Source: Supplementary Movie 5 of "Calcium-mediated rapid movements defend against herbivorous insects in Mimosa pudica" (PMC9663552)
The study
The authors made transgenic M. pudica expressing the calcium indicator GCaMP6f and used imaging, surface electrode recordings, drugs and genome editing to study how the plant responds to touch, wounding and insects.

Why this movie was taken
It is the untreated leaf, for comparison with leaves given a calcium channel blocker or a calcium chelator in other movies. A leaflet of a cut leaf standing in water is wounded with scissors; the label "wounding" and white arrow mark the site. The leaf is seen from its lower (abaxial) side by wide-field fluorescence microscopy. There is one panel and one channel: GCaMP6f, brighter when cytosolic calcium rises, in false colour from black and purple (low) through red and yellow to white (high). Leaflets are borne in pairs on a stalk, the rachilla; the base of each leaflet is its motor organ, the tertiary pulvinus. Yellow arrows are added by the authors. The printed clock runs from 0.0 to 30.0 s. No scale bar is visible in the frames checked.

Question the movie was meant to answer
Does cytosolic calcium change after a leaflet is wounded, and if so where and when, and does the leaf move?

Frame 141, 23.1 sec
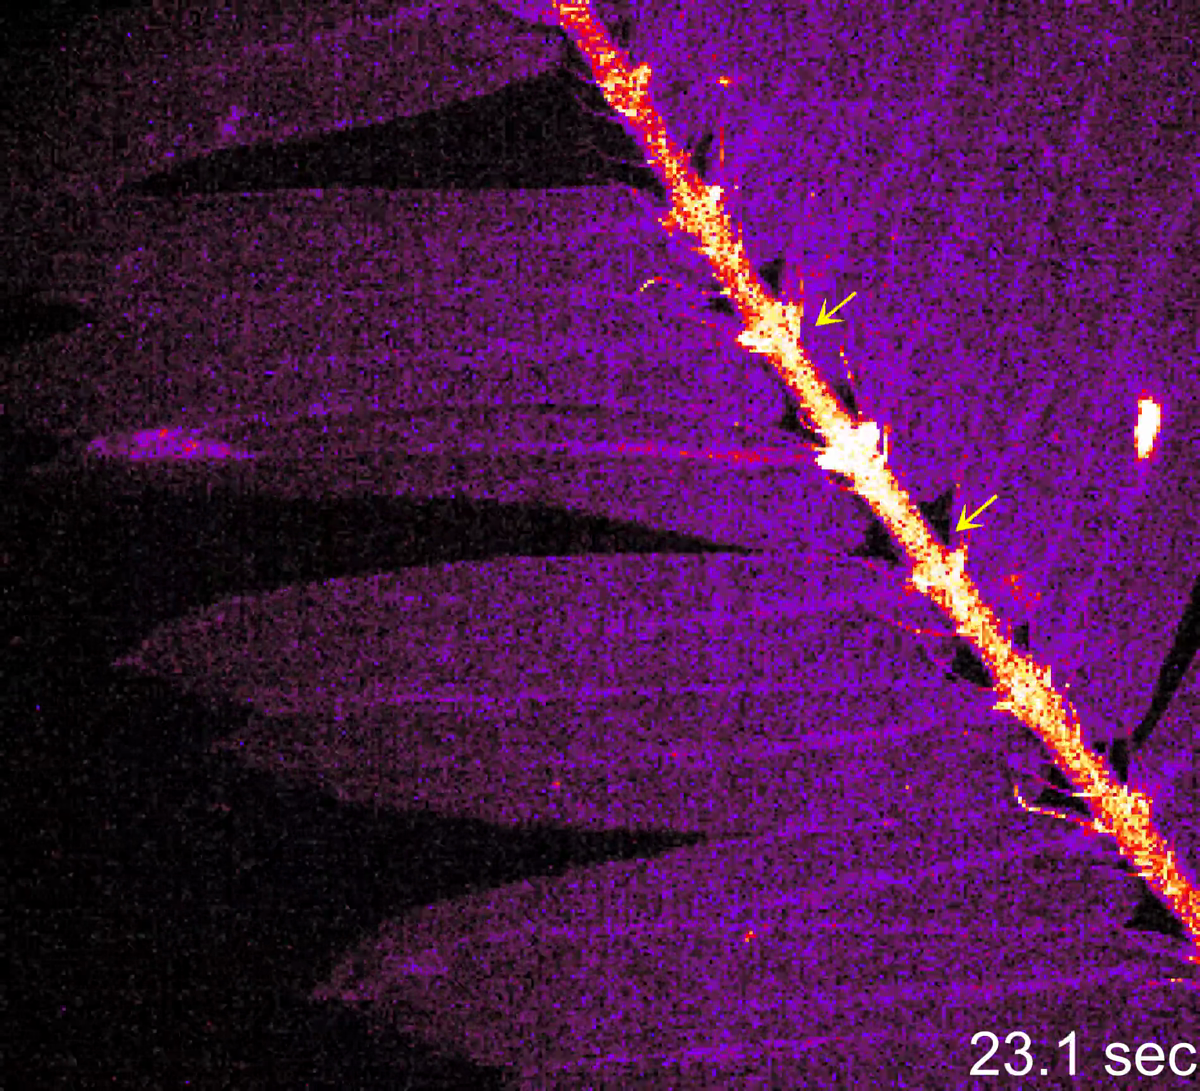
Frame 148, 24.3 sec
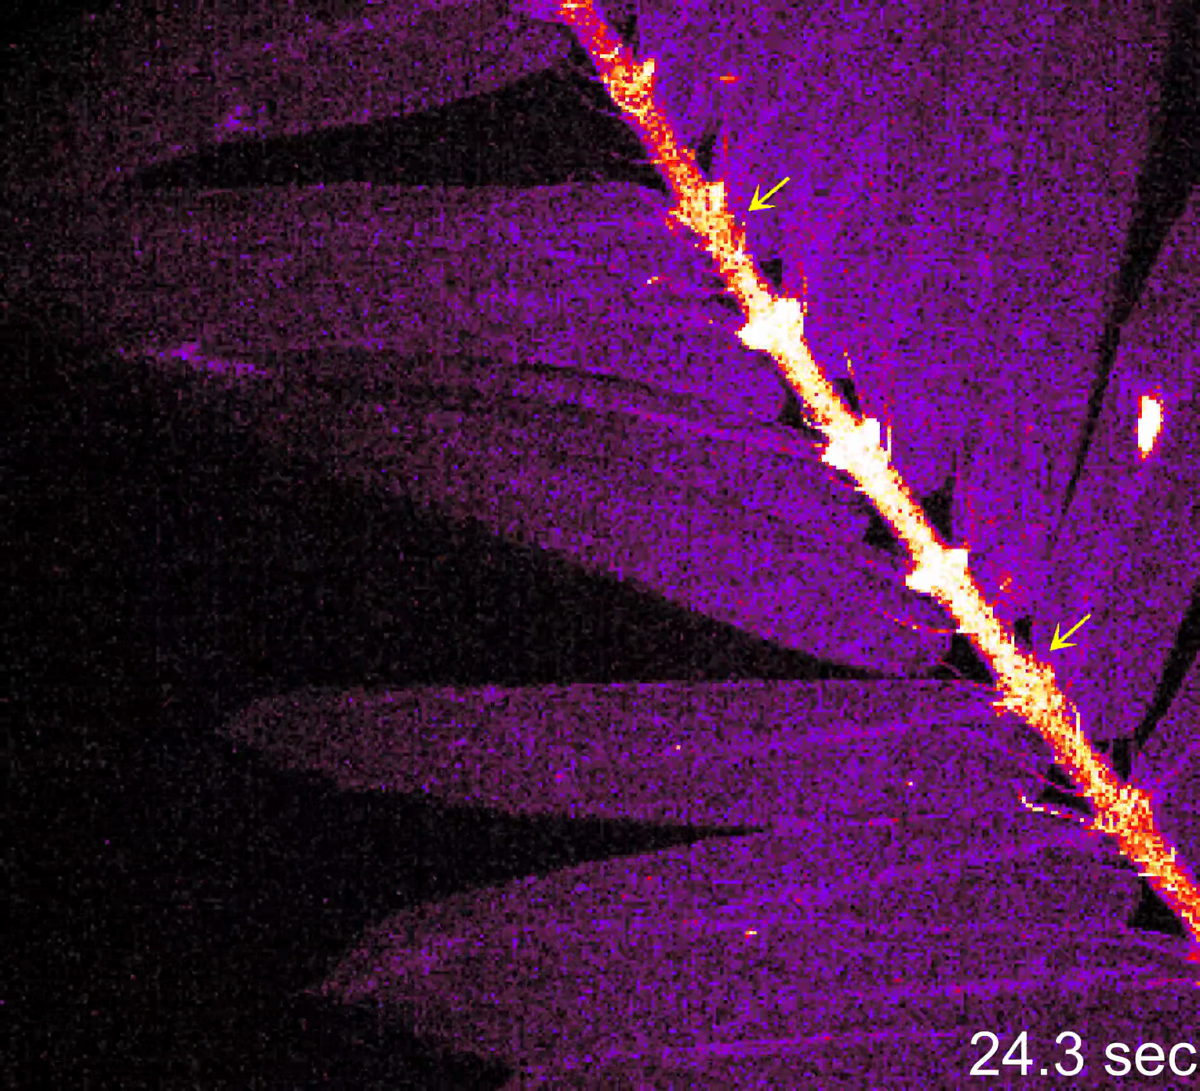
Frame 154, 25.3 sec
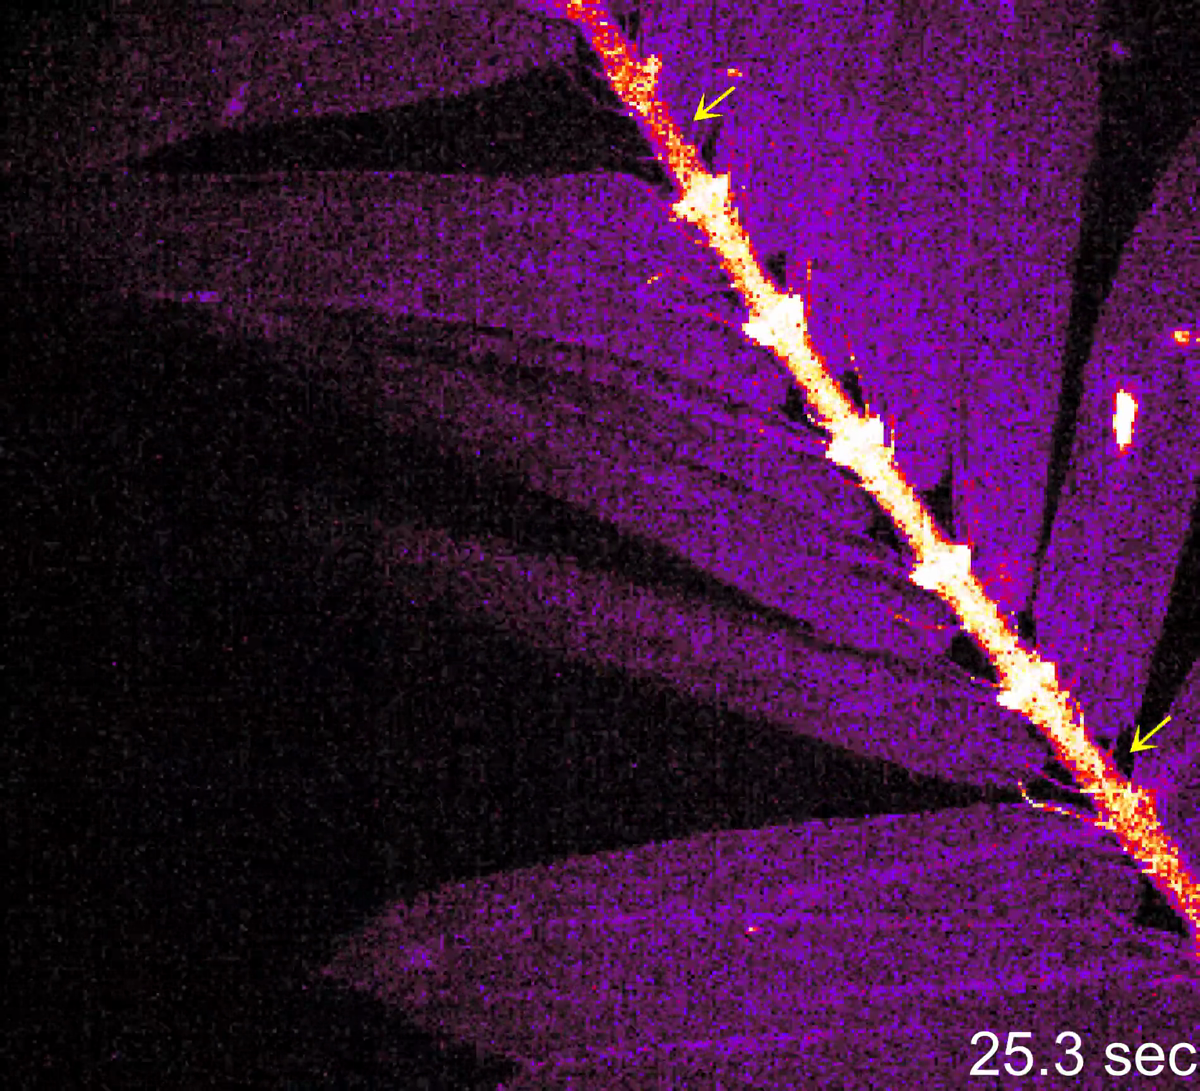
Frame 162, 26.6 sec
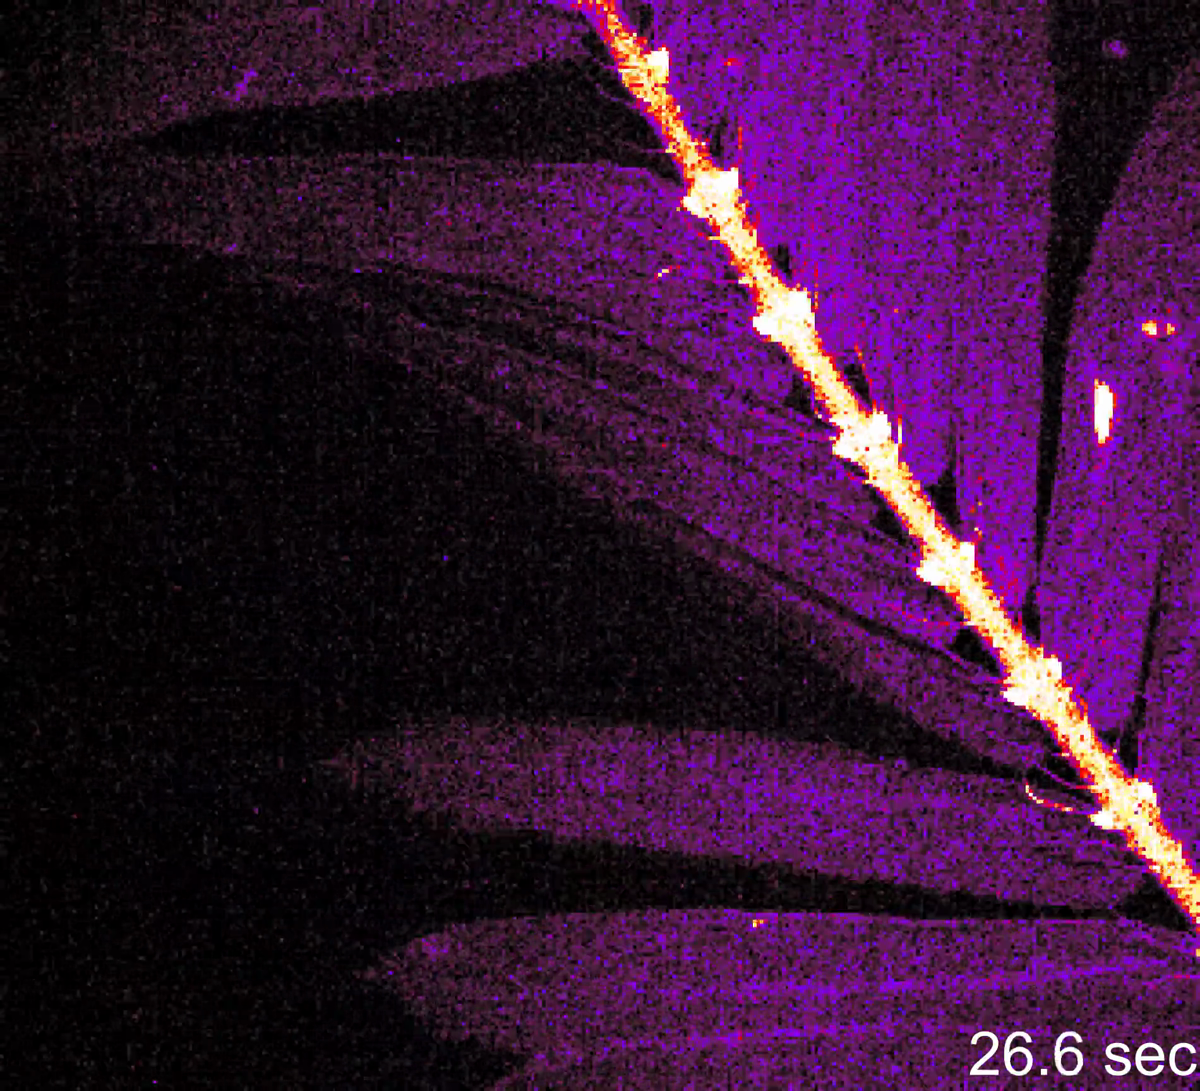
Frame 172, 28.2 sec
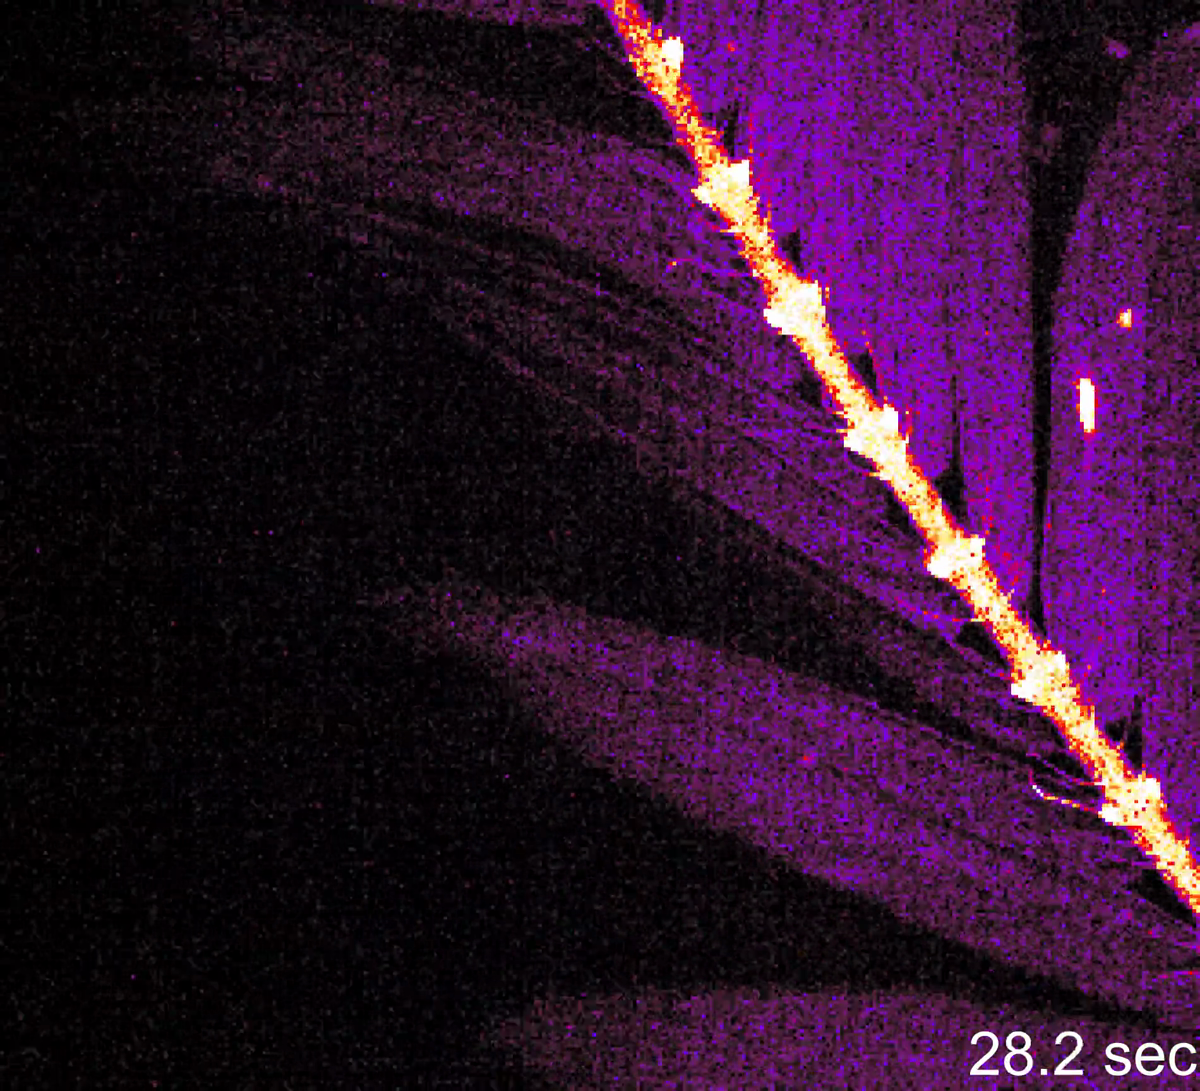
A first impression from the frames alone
The delay from pulvinar calcium to visible bending seems longer tipward than baseward. By the notes' timings, the first three baseward leaflets bend within about 0.2 s of their pulvinar calcium rise and swing fast. The second and third tipward leaflets lag by roughly 0.4–1 s and fold gradually, although their pulvini brighten clearly. If calcium were the only limit, the delays should match. Leaflets fold toward the tip, so baseward ones swing into space already vacated, while tipward ones meet a still-spread neighbour. A mechanical brake, a motor-cell gradient with leaflet age, or hidden motion could explain it. It suggests that the direction of signal travel changes how quickly a leaf closes.

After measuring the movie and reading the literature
Wounded Mimosa leaflets close in steps
In both sensitive-plant leaves where the wounded leaflet could be tracked, it began to close, paused, and moved again just after calcium reached the next leaflet toward the tip; whether that neighbour was blocking it is untested, and one unwounded leaflet in a tipward wave showed no such pause.

The reader proposed that leaflets tipward of a wound bend later after their calcium rise than baseward ones. Two results go against a general claim. In Movie 5 the long delay can be measured for only one of three tipward leaflets. And in Movie 14, where the wave runs tipward, the one unwounded leaflet I could track swings promptly and smoothly as calcium passes its base.

Movie 5 sends calcium both ways from the wounded leaflet's node with nearly symmetric timing. Three of three baseward leaflets move 0.3-0.6 s after their calcium. The third tipward leaflet sweeps fast 1.15-1.3 s after its own, but its edge creeps earlier. The first tipward leaflet is displaced 1.3-1.6 s before its own calcium, when the wounded leaflet swings. The second has no readable onset.

The sturdier observation is on the wounded leaflet, tagged by its bright wound. In Movie 5 it swings, stalls, then steps within 1-2 frames of calcium at the first and second tipward nodes, but not the third; a weak later step has no visible partner. In Movie 13 it stalls for about 0.4 s and restarts one sample after calcium onset at the next tipward node, with a gap still open behind it in the column measured. That is two of two wounded leaflets, against none of one unwounded leaflet.

The pause and restart are seen; their cause is not tested. I favour obstruction by the still-open tipward neighbour (about 0.5): leaflets fold tipward, and the neighbour is moved before its own calcium. The main rival (about 0.3) is two-stage activation of the wounded pulvinus, first by the vein signal and then by the rachilla signal. It fits the gradual calcium rise at that pulvinus and the fact that only wounded leaflets stalled; it does not explain the later step or the displaced neighbour. Pushing by baseward leaflets fits the timing in Movie 5 but not the gap in Movie 13. Movie 14's fast node-to-node timing and 0.2 s sampling could hide a short stall, so it limits the claim without refuting obstruction. No side view exists, so contact and out-of-plane motion are unknown.

The paper shows bidirectional waves and a 0.15 s lag at single nodes; the figures of this experiment, including Supplementary Figs 3, 5 and 6, give no direction-dependent delay or stepwise closing. PMC11516152 is the nearest other paper and, in passages read, does not discuss obstruction. Removing the tipward neighbour before wounding would decide it.

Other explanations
1. Two-stage activation of the wounded leaflet's own pulvinus (slow vein signal first, rachilla signal second), about 0.3. For: stalls were found only in wounded leaflets (2 of 2, versus 0 of 1 unwounded); P0 rises gradually over 133-142 where others jump in 3-4 frames; node half-rise in Movie 13 only at frame 90. Against: another step at 152-155 after P0 plateaued; does not explain L-1's early displacement or L-3's late sweep.
2. Push by baseward leaflets, about 0.1. For: in Movie 5 they move at ~145, 150-152 and 158-160, so timing cannot exclude it; in Movie 13 L+1 also starts to move at 99. Against: visible gap in Movie 13 at restart (one column).
3. Age or motor-cell gradient toward the tip, about 0.1. For: L-3 is slow. Against: Movie 14's leaflet is prompt; does not predict L-1 moving before its calcium.
4. Projection, hidden edges and different edges scored on each side: inflates the delay asymmetry; cannot by itself make a tracked patch pause and restart, but defocus/out-of-plane folding could hide motion during the pause.
5. Rachilla rotation: under 1 deg by frame 164; can add to the slow creep, not the fast sweeps.
(Explanations overlap; numbers are rough shares.)

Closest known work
PMC9663552 (source, opened): same leaf and wave; 0.15 s lag; no direction-dependent delay or stepwise closing.
PMC11516152 (passages opened): nearest other paper; leaflet-by-leaflet folding curves and delays between neighbours, order discussed as signalling. No calcium, and no obstruction in the passages read.
PMC7284940 (passages opened): review of pulvinus mechanism and propagation.
PMC5377328: title and opening only, not opened.
Left as new: the pause and restart of the wounded leaflet timed to the tipward neighbour's calcium (2 leaves), and one neighbour displaced before its own calcium (1 leaflet).

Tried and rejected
General claim that tipward waves make leaflets stall: dropped after the Movie 14 leaflet showed a smooth, prompt swing. Fixed-window traces missed L-2 and L-3, replaced by tracked windows. Edge tracking jumped between edges for L-2 (after 166), L-3 at x=300 (after 162) and the L-1/L-2 gap (after ~136); those segments were discarded. Movie 13 and 14 kymographs were too overlapped on the tipward side for per-leaflet delays. Rachilla rotation rejected as cause of the fast sweeps. Last search found no prior report, within title/abstract matching.

